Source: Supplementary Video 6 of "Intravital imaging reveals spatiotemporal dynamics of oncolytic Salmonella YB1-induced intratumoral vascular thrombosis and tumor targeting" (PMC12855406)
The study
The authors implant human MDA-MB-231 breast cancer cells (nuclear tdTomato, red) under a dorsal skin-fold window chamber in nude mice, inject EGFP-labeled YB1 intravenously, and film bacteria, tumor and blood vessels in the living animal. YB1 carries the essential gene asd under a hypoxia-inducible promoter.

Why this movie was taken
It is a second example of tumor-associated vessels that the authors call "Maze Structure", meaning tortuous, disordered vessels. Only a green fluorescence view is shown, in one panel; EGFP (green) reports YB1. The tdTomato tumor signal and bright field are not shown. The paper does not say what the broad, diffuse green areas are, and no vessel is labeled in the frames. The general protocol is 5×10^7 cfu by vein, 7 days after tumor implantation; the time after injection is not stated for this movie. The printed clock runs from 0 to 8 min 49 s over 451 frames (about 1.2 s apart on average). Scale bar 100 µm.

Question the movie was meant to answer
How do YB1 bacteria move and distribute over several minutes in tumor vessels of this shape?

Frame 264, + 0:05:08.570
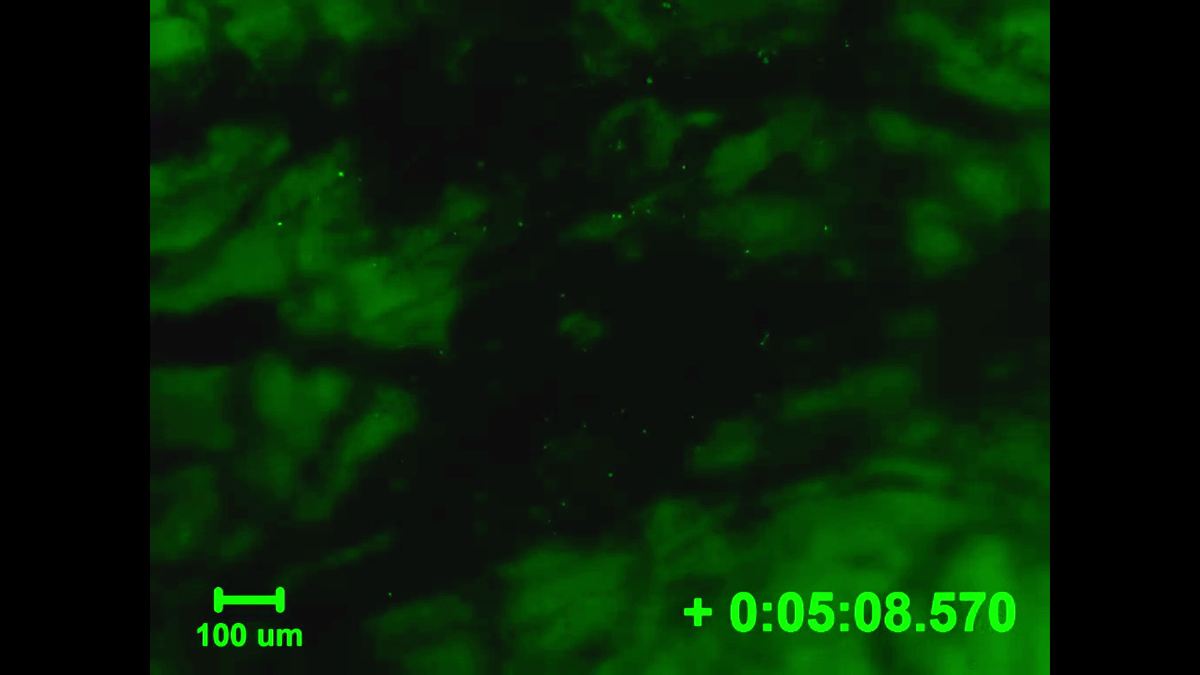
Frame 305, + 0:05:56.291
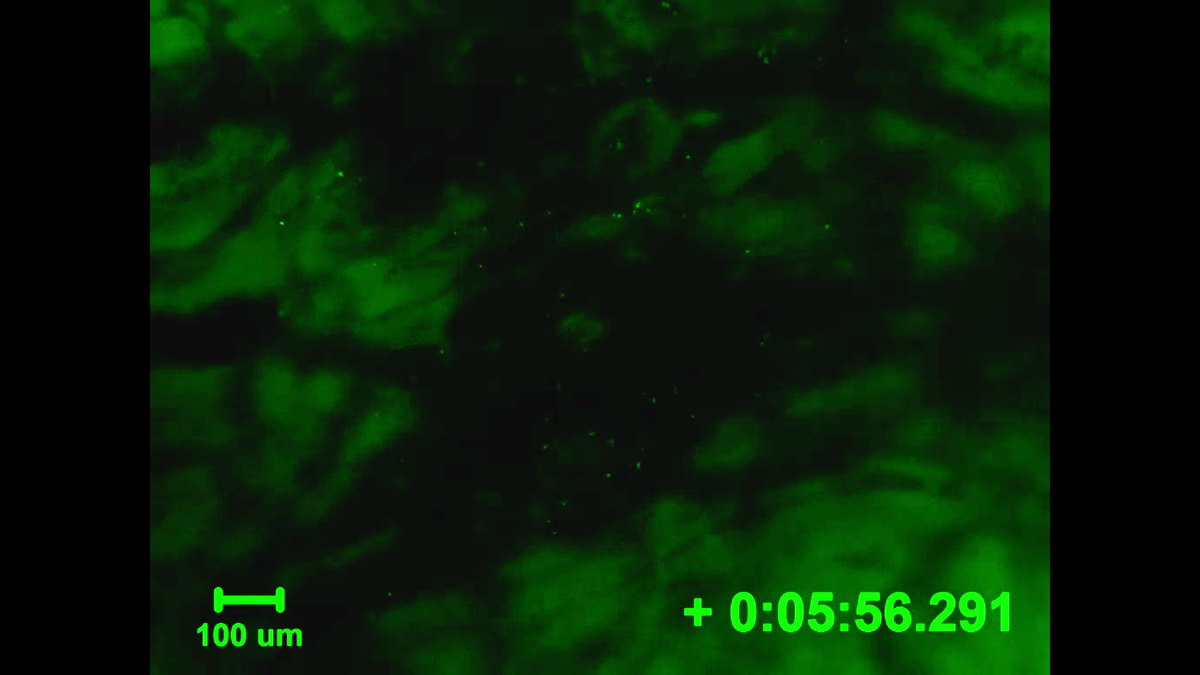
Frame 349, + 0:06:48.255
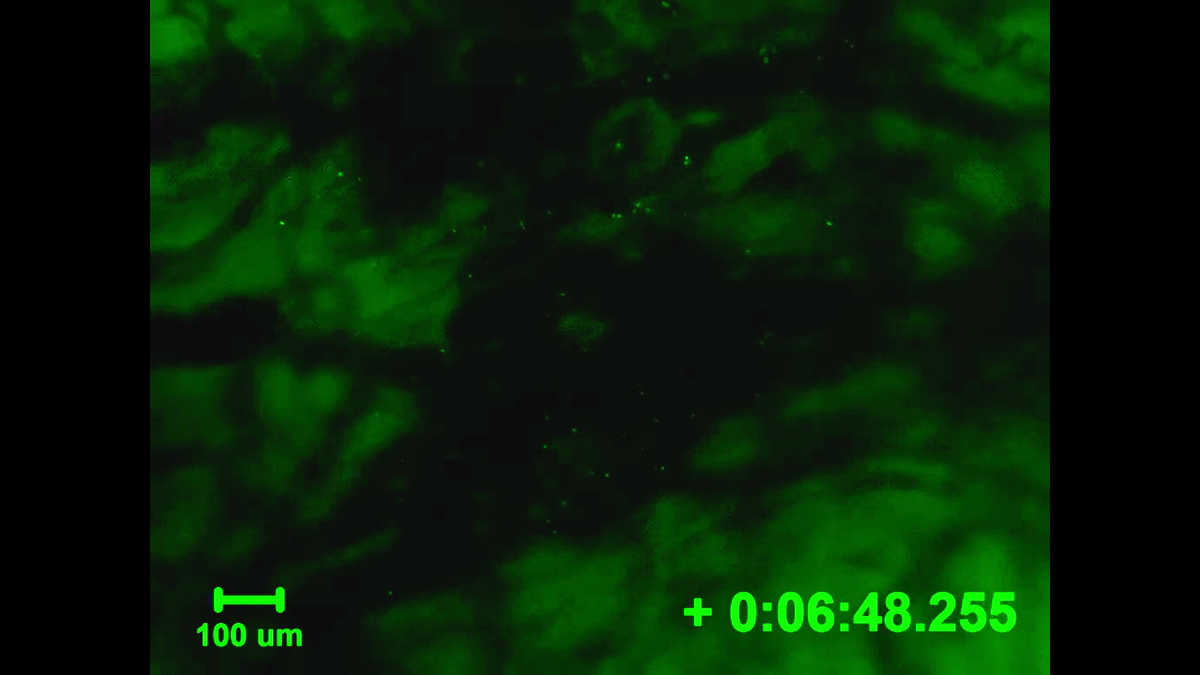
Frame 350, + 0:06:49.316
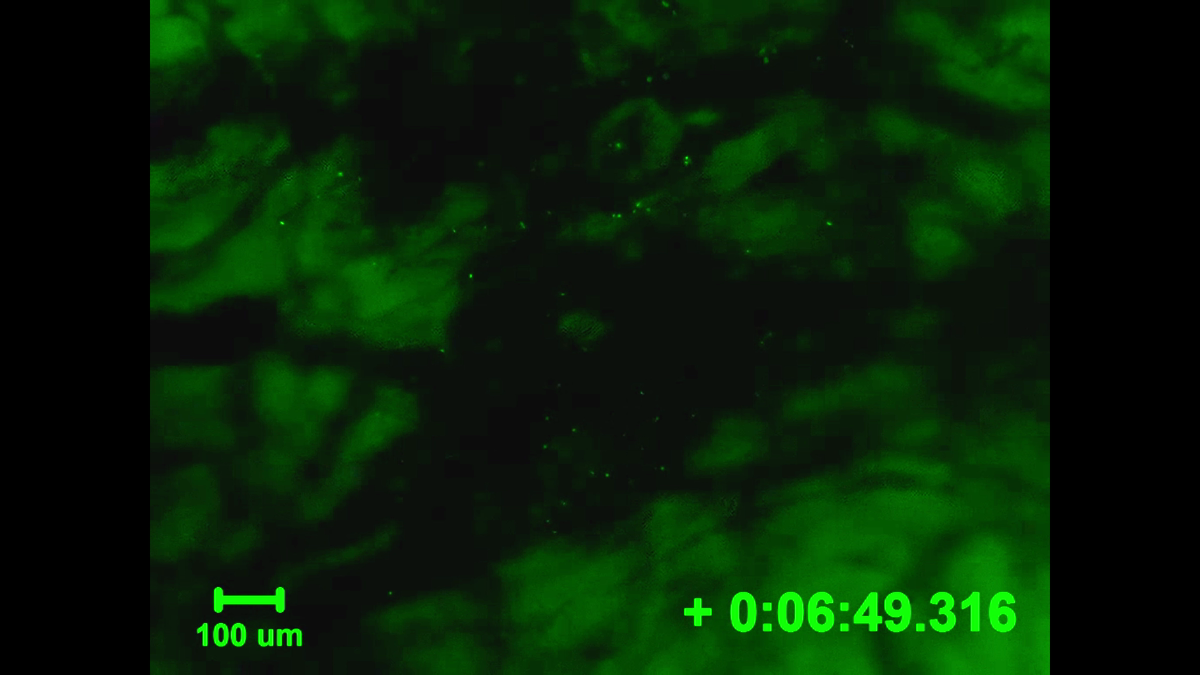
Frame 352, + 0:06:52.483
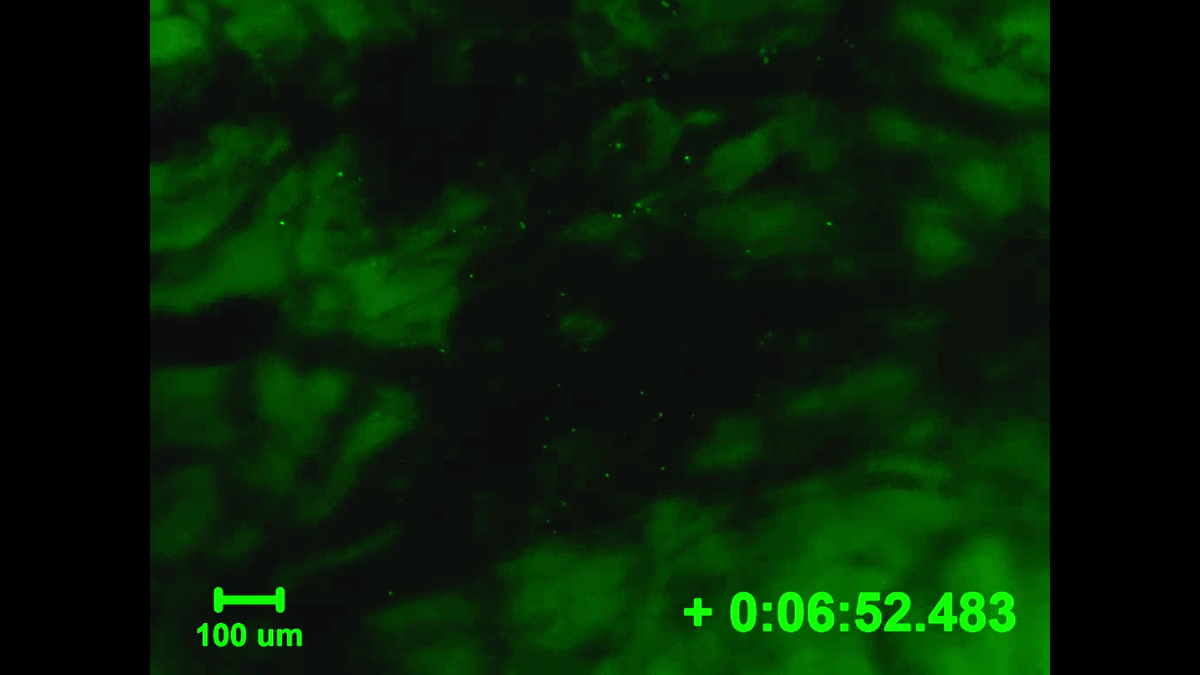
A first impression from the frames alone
A small area sends single YB1 onto several branches in a burst. Seen: from about 5:30 several cells leave one small area within seconds to tens of seconds. They take at least three lines, one of them used near 0:20, and one cell heads back toward the left-hand tissue side. Earlier traffic here was only occasional. Inference: a feeding vessel may rise into focus at a junction, a branch may have reopened, or a lodged bacterial clump or bacteria-laden host cell may be shedding single cells. The shedding-depot idea would be a distinct way to spread YB1 within a tumor, but no large source is visible.

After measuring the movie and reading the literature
A brief rush of bacteria near one point
In one dark patch of a mouse tumor, about four to six single Salmonella appeared near one spot within half a minute and left along three lines, but cells had used that spot and partly the same lines before, so uneven traffic through a small vessel branch is likelier than a clump shedding bacteria.

What cannot be tested comes first: this movie shows no vessel wall, plasma or red-cell flow and has no depth series, so the cause of the event is inferred throughout. The burst itself was not looked for in the other movies, and the normal-vessel movie was not measured.

What is seen: around 5:30, single bright dots appear near one 25 µm-radius disc in the lower dark gap and leave along three lines, up-right, right and left. My generous list holds 13 passages in the movie, six of them between 5:28 and 5:56. Rechecking shows that two, perhaps three, of those six are one left-going cell. The firm count is four, the range four to six.

Is it a burst? Six of 13 gives p=0.003, but four of 10 gives 0.09 and three of nine gives 0.43; automatic track starts give 0.016. Place and window were chosen after seeing the movie. Dot counts in the region rise before the burst and stay high partly because slow cells linger. Upper-middle, top and left regions also climb after frame 286, though not above their early levels. Other cells nearby first appear elsewhere. So an uneven half minute is real enough to see, but not shown to exceed chance.

Why a branch point is likeliest: five earlier passages used the disc, including a cell that rested there in frames 1-12. Burst positions overlap pre-250 paths in 58% of cases, against 43% for the best rotation; but compared with all non-burst frames, the overlap only equals the best rotation, 68%. In four of four other movies measured, dots run mostly along dark vessels, judged by eye, and Figure 2D shows such transit. Cells do not change speed together, which gives no support to a shared flow pulse, though the test is weak.

A shedding clump or loaded host cell is not supported: no bright body sits at the site beforehand. A dim or deep one remains possible, about 5%.

The file itself is a limit. It refreshes at frames 130, 258 and 386 and resting dots change brightness there, so visibility of faint cells varies; coherent motion over many frames within one interval is not explained by that.

The paper cites the movie only as a maze example and reports no such event. The nearest result that I opened is that paper's own single-cell transit; only the description of one uneven episode is left as new. Interest is low.

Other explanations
These concern why traffic bunched and are not all exclusive of the branch-point reading.
1. Chance bunching of arrivals (about 0.4): for, p=0.09 and 0.43 on stricter lists; against, p=0.003 and 0.016 on generous lists, all uncorrected.
2. Local reopening or flow rise (about 0.3): for, regional dots rise from frames 251-280 on; against, no flow signal, no speed synchrony, and upper-middle, top and left regions partly rise too.
3. Focus or codec effect (about 0.15): for, the file refreshes at 130, 258 and 386, resting-dot brightness changes at refreshes, image texture drifts, and several regions climb after 258. Against as sole cause: dots move coherently inside one refresh interval, and the same detector finds the frames 12-40 episode.
4. Shedding depot, lodged clump or loaded host cell (about 0.06): for, common site, and a cell rested there in frames 1-12. Against, no bright body in medians of frames 235-250 or 258-281 (max DoG 3.5 and 3.1), and prior use of the site. A dim or deep source is not excluded.
5. Swimming through tissue (about 0.05): speed fits; repeated narrow lines argue against.

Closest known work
Nearest opened: PMC12855406 (source, opened). Same: YB1 moving and lodging in maze vessels, and single cells passing between vessels in Figure 2D. Left as new: only the description of one uneven episode (4-6 passages) at one site in one movie.
PMC2724709 (opened by keyword): mostly single Salmonella in or near tumor vessels in the first hours, with blood influx; fixed sections, no live tracking.
PMC2033835 (not opened; abstract): red-cell flux in mouse tumors changes at least twofold in over half of microregions within 60 min; no bacteria, and slower (6-45 min).
The intravital Salmonella study cited by the paper (Forbes) was not found by search and is known here only through the source text. Six searches were run.

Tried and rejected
Drift as cause: under 1 px. Bright source at the origin: none found; a dim or deep one could be missed. Shared flow pulse: not supported, weak test. Focus or codec as sole cause: rejected, kept as a rival because several regions climb after the refresh at 258. My earlier statement that other regions show no rise was wrong and is withdrawn. Uniqueness: other 80 px boxes of this movie also peak in time (43 detections at (480,250), frame 31). First scale-bar attempts failed, redone in a check. First other-movie analysis returned nothing, rerun without Video 4; Video 5's top time peaks come from its printed clock.

